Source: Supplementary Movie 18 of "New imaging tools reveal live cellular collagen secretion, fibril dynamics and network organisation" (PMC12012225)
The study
The authors tag the type I collagen α2 chain with the bright fluorescent protein mNeonGreen (mNG-Col1α2), express it in cultured human cells, and film its transport inside cells and the collagen fibrils laid down outside them.

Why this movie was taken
It is one of a set of long time-lapse movies of collagen deposited by living Saos-2 human osteosarcoma cells, transfected with mNG-Col1α2 and given ascorbic acid to support deposition. No drug treatment is described for this movie. Single panel, single channel, shown with inverted contrast: darker means more mNG-Col1α2 signal, and the dark lines are collagen fibrils. Cells and their membranes are not labelled, so they cannot be seen directly. Spinning disk confocal, 100x objective, one frame every 5 min, 17 frames. No clock or scale bar is visible in the frames supplied; the field is a cropped, enlarged region.

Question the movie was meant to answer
Do deposited collagen fibrils change in shape, position or arrangement over time, and if so, how?

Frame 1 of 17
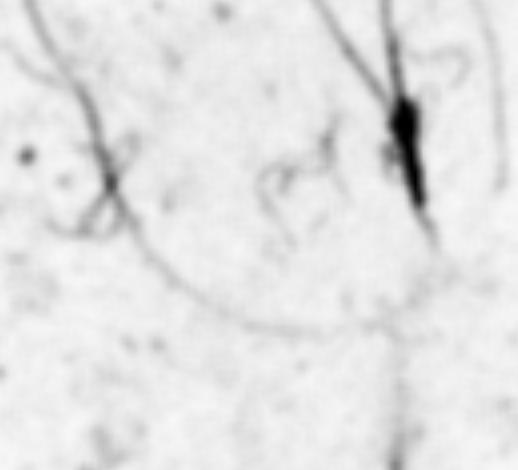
Saos-2 osteosarcoma cells are depositing type I collagen, and mNG-Col1α2 marks where the tagged chain has gone. In such cells the α2 chain folds with two α1 chains into procollagen in the ER, helped by ascorbate-dependent prolyl hydroxylation; once it is secreted and its propeptides are cleaved, the trimers assemble into fibrils. Cells can then grip fibrils, typically through integrins linked to actomyosin, and pull, bend or bundle them. The movie asks whether deposited fibrils are rearranged in this way or stay put.

At the start the collagen is already a sparse, uneven network. Two fibrils converge into a short, very dense spindle that tapers to a thin tail, so much more collagen is concentrated there than in its neighbours; this is probably a bundle of several fibrils, though local accumulation or a folded fibril would look similar. A long fibril sweeps in a smooth curve past a knot where thinner strands loop and cross, and its faint far end approaches another strand below the spindle. Between them lies a weak, kinked tangle, perhaps slack or thin fibrils. Scattered puncta could be intracellular carriers or small extracellular aggregates. With the cells unlabelled, one frame cannot show whether any fibril is under tension.

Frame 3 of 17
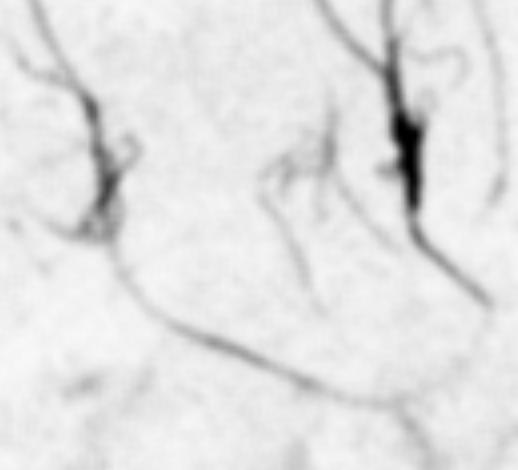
The fibrils do not stay put: within ten minutes the network is drawn away from the knot and spindle, most likely by a cell pulling on it. The long curved fibril and its branch point shift outward together, mostly in the first five minutes; the branch point then nearly holds while the spindle's tail straightens and is drawn further sideways. Such coordinated displacement fits traction on existing collagen better than growth from fibril tips, although refocusing may add some of the visible length. My earlier reading of a fibril merely approaching a strand needs updating: five minutes in, an arc links it to the spindle's tail, so pulling at one point could load both. That arc is now faint, through defocus, thinning or a weakening link.

The slack central strands also extend and straighten in the same general direction. Above the spindle, the fork between the two fibrils moves up as they come together, like zippering, and the knot's loops gather more tightly, both consistent with bundling.

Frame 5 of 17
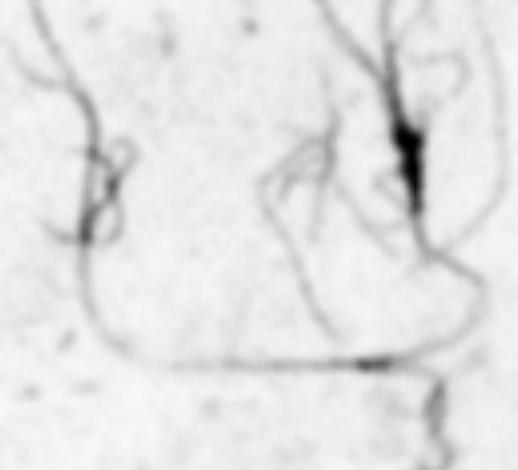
The pull on the network has changed direction over these ten minutes rather than simply continuing. The branch point retreats toward the spindle, and the strand leading away from it, drawn out before, hooks and then crumples, as a fibril would when its far end is released or pushed inward. Meanwhile the long fibril bows outward below the knot and straightens beyond that bend, so probably a cell now loads it from a new site. The spindle barely moves, suggesting firm anchorage.

Collagen is now denser beside the branch point, probably where strands are drawn together or overlap; deposition is not excluded. The arc to the spindle's tail is clear again, so its fading was not a lasting break. A neighbouring fibril also now meets the tail, through attachment or refocusing.

I must correct the knot: its gathering was temporary, because its loops have opened beside a straighter main strand. Close packing there did not mean stable bundling.

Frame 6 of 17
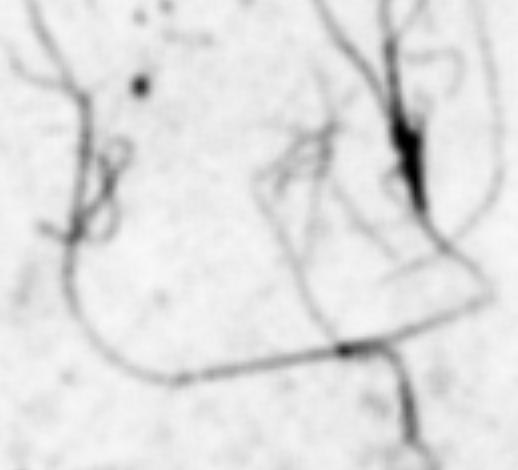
The network is being pulled taut again, with the load apparently focused on a few points. The slack arc between the branch point and the spindle's tail has become two nearly straight runs meeting at a sharp corner, and the tail has lost its kink. A fibril bowing freely would stay rounded, so something probably holds that corner: a cell adhesion, a substrate attachment or a crossing fibril. The dense collagen beside the branch point shifts toward the knot as the long fibril bows further outward there, so this collagen is probably carried along with the fibril rather than newly deposited. The spindle again hardly moves.

The crumpled strand has also straightened, so its slackening was reversible and lasting release of its far end now looks unlikely. The branch point has moved up to a central strand's end; whether they bind or only overlap is unclear. A compact mNG-Col1α2 punctum appears near the knot, possibly a carrier or an extracellular aggregate.

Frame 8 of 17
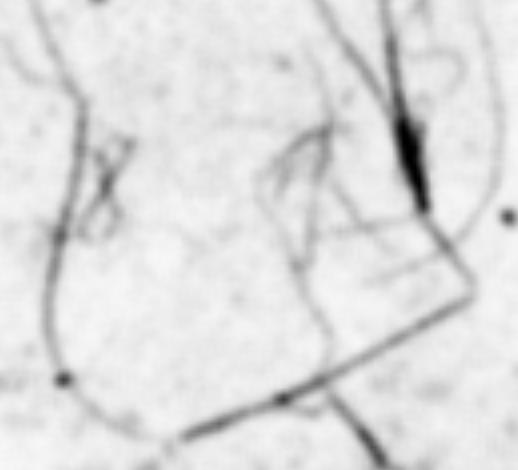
The network is still being pulled, now away from the spindle and past the branch point, and the load is reaching some junctions and testing others. The fibril from the corner becomes one straight line while its dense spot is carried steadily toward the long fibril for ten minutes, so existing collagen is probably being dragged by a cell. The visible path from the spindle to that spot also lengthens by about a fifth. Tip growth is not needed for this: overlapping or folded strands may pay out, the fibril may stretch, or it may be pulled flat into the focal plane. The corner gives slightly and the spindle's tail straightens, so I overstated how firmly that corner was held; the spindle itself still resists.

The side strand straightens but no longer meets the fibril squarely: a thin slack loop now joins it to the dense spot. The branch was probably two fibrils lying side by side, now partly peeling apart. The central strand's end follows the fibril and its lower part bends, favouring attachment over mere overlap.

At the knot, the main fibril shifts outward while the loops stay behind and their visible link is lost. The long fibril's curved lower part has faded, through thinning, defocus or a break. A punctum now sits on it, but I cannot trace it to the earlier one.

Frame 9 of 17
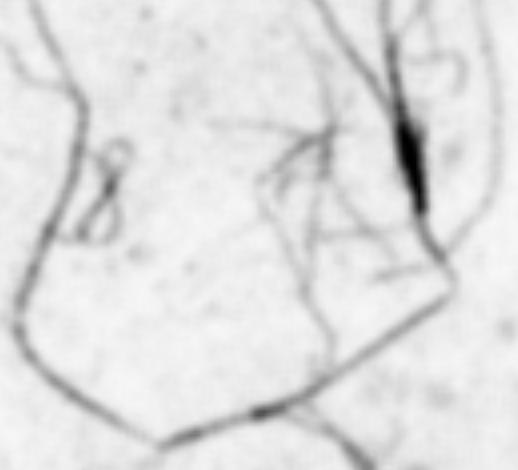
The pull now runs through the long fibril, tightening the chain that links it to the spindle. Below the knot, the long fibril shifts far outward within five minutes and goes from a smooth curve to two straighter runs meeting at a bend, probably where a cell grips it. A clear corner also separates its lower run from the dense run, so the former arc is becoming a series of straight segments. The dense spot keeps moving toward the long fibril and the distant corner is drawn inward and blunted, while the path from spindle to spot keeps the same length. Existing collagen is therefore probably being hauled along the chain. The spindle stays put while its tail bends.

The side strand's slack loop has been taken up into a thin, nearly straight strand, and the main fibril bends beside it, suggesting that the strand still tethers it.

I should correct two doubts: the long fibril's lower part is clear again, so its fading was not a lasting break, and thin links again join the main fibril to the knot's loops. The punctum is gone from the fibril, so it was probably a passing carrier or loosely held aggregate, although defocus is possible.

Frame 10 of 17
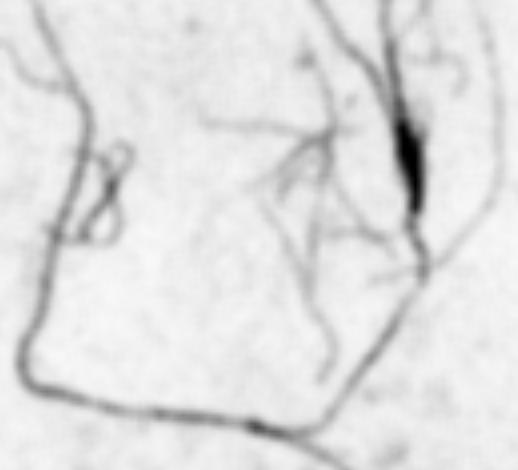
The load has shifted along the chain within five minutes, so straight runs and corners form in new places and the chain becomes a rough U. Below the knot, the long fibril's bend moves further from the knot and tightens to near a right angle, while the corner between it and the dense spot flattens. A new corner of about 115° forms where the side strand joins, and that strand now leaves almost in line with the dense run, as expected if it carries tension and is probably anchored or pulled by a cell. Beyond the dense spot, the strands that had peeled apart lie closer together again, so the peeling was at least partly reversible. The old corner near the spindle is drawn further inward and the tail kinks, but the spindle still holds.

The neighbouring fibril still meets the tail and now lines up with a faint strand beyond it. It may be one crossing fibril that helps hold the corner, though overlap is possible.

The central strand's hooked end stays behind as the main fibril moves away, so I was wrong to favour firm attachment: they overlapped or were weakly bound. At the knot, the main fibril shifts back toward the loops and their links are clearer, supporting continued tethering.

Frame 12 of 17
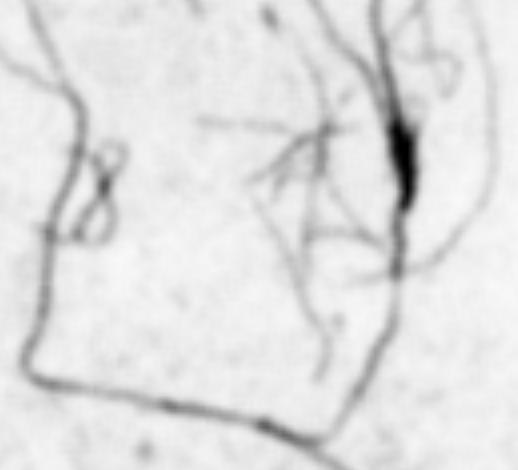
The pull along the chain is being redistributed, and the steady haul toward the long fibril has stopped. Beside the side strand, the dense spot edges back toward the junction, and the long fibril's bend backs toward the knot by a similar distance, both mostly in the first five minutes; a cell has probably eased or shifted its grip there. The junction itself moves outward and sharpens over the same five minutes, so the side strand's far end is probably being pulled by a cell. Its angle closes from about 115° toward 100°, making the U squarer.

The spindle's tail then loses its kink and lines up with the spindle, as expected if tension now runs along its axis. The tail's end swings inward, well beyond the slight shift of the whole network, and carries the crossing fibril with it. That favours attachment, but I should correct my idea that this fibril holds the corner: it yields, and a new bend has formed further along the chain.

Above the knot, a slack branch straightens and the long fibril angles more sharply where they meet, so this branch is probably loaded too. The knot's loops keep their shape and links.

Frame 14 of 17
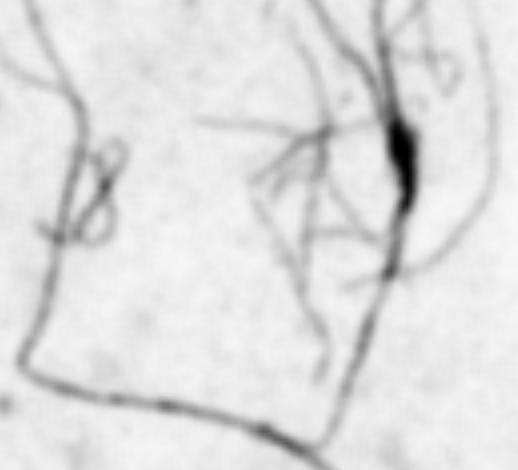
The chain is still being adjusted, with slack taken up beside the spindle while other parts bend or relax. The new bend beyond the spindle's tail first smooths into a curve and is then pulled out, leaving a nearly straight run from the tail to the side-strand junction, so nothing held that bend for long. With that run straight, the former arc is now a square U: its sides meet the run between them at nearly right angles, both at the long fibril's bend and at the junction. The side strand turns away more steeply as the junction shifts slightly outward, probably because a cell has changed its direction of pull there. The tail's end again moves inward with the crossing fibril, further supporting attachment; the spindle holds.

Below the knot, the long fibril's bend sharpens almost in place, as expected at a localised grip. The fibril above it shifts toward the loops, mostly in the first five minutes, but the run to the junction now bows gently, so tension is probably uneven.

The branch above the knot curves slightly again, so any load I inferred there was probably brief. A faint strand now seems to link the central tangle to the spindle, although refocusing could reveal it.

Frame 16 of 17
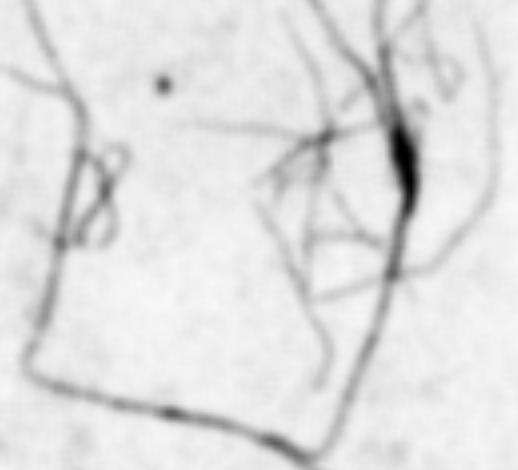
The square U largely holds while the pull on the long fibril perhaps eases a little, so the cell is probably adjusting its grip rather than hauling further. The bend below the knot stays sharp for five minutes, then rounds slightly, almost in place. The run to the side-strand junction straightens and then bows again; the junction shifts slightly outward with the network and its angle does not change. The run from the spindle's tail now curves outward, so it too may be less taut; the spindle holds.

The crossing fibril bends more sharply outside the tail, and its inner end, mostly in the last five minutes, reaches the central strand. Sliding or refocusing explains this at least as well as tip growth, and contact is not proof of bonding. The faint strand between tangle and spindle persists and is clearer, making a real link more likely.

A dense mNG-Col1α2 punctum appears within five minutes, probably a moving carrier or loose aggregate, and no fibril forms from it here.

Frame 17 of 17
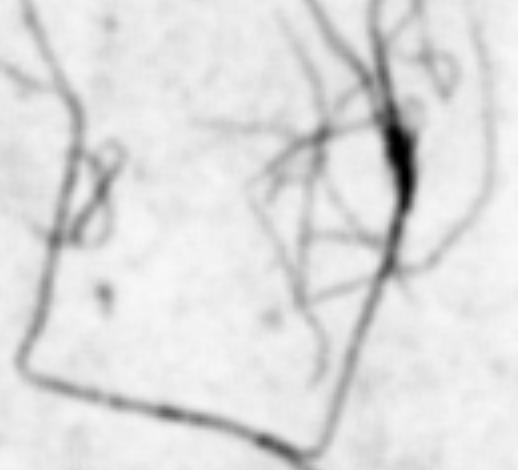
The chain tightens again beside the spindle. Allowing for a slight shift of the whole network, the outward curve between the spindle's tail and the side-strand junction is drawn inward and nearly straightens. A corner now forms where the crossing fibril meets the tail, as expected if that fibril is attached and resists the pull. I dismissed its holding role too completely: it yields, but probably still restrains the tail. At the junction the run still hooks round before joining the side strand, while the run toward the long fibril still bows, so tension remains uneven.

The crossing fibril still reaches the central strand, making brief overlap less likely. The dense punctum is gone and others appear elsewhere, consistent with mobile carriers or loose aggregates.

Over 80 minutes, a smooth curve of deposited collagen has been pulled into a square U of nearly straight runs, with corners close to right angles, between a steadier knot and spindle. Cell traction is the likeliest cause, as in bone-cell cultures where moving cells continually stretch and deform forming fibrils [PMC6759523], but with cells unlabelled it remains an inference.

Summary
Saos-2 cells secrete procollagen that assembles outside them into fibrils, here marked by mNG-Col1α2. The movie shows an existing network being rearranged, probably by unlabelled cells pulling on it. The main result is that a smooth collagen curve straightens into a square U. Over the first 10 min the long curved fibril and its branch point shift outward. By 20 min the branch point has retreated and one strand crumples; by 25 min that strand is straight again, so the slack was reversible. From about 20 to 45 min the chain between the long fibril and the dense spindle is hauled along: its dense spot travels, the smooth curve gives way to straighter runs, and corners form and disappear. By 45 min the chain is a rough U and the steady haul ends. One corner is already close to a right angle; the other closes from about 115° to about 96° by 80 min, while the runs tighten or relax locally. The spindle stays comparatively steady, so it is probably well anchored, and the crossing fibril appears to restrain its tail. Meanwhile the central strands become clearer and more connected, through deposition, recruitment or refocusing.

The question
Yes: deposited fibrils change in shape, position and arrangement over minutes. They translate, bend, crumple, straighten and change how they connect. The movie answers this clearly. Frames 1, 6, 9 and 14 show the smooth arc becoming a chain of straight runs and corners, and frames 5 to 6 show a crumpled strand recovering. The spindle and the knot's loops move far less than the chain, so drift of the whole field cannot explain it. The visible chain from knot to spindle keeps its length within about 1% from 15 to 25 min, lengthens by roughly a tenth by 35 min, and then stays within about 2%, so most of the shape change does not need growth. The lengthening could be strands paying out or stretching, or the fibril being pulled flat into the focal plane. The movie only partly answers how. Local, direction-changing movement fits cell traction, and in bone-cell cultures moving cells do stretch and deform forming fibrils [PMC6759523], but here no cell, adhesion or force is visible, and fluid flow or passive dragging remains possible. Attachment, overlap and new growth also cannot be fully separated in one focal plane.

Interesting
1. Sharp bends form, move and round off, and the last two settle near right angles. They could be adhesion sites, or weak points where fibrils kink. I am moderately confident that force is localised, less so that adhesions are the cause. Label integrin or paxillin together with the membrane, then inhibit myosin II or block β1 integrin.

2. The knot's figure-of-eight loops keep their shape from about 25 to 80 min while the neighbouring main fibril moves past. They may be pinned to the substrate, cross-linked, or simply shielded from load. The persistence is clear; its cause is uncertain. Inhibit lysyl oxidase, image in z, and cut the thin links with a laser.

3. Collagen signal per length roughly doubles along the moving chain between about 20 and 40 min, while the knot's loops and the same fibril above the knot change little. Most of the rise comes in two jumps, with a dip at 30 min, which fits fibrils coming into the focal plane, perhaps with bundling, better than steady deposition. Dense segments also last for many minutes and one travels with the chain; I favour overlapping strands, with low to moderate confidence, because segment identity is not certain throughout. Image in z, photobleach marks along the chain to measure stretch and sliding, use pulse-chase labelling to detect new collagen, and use correlative electron microscopy to count fibrils.

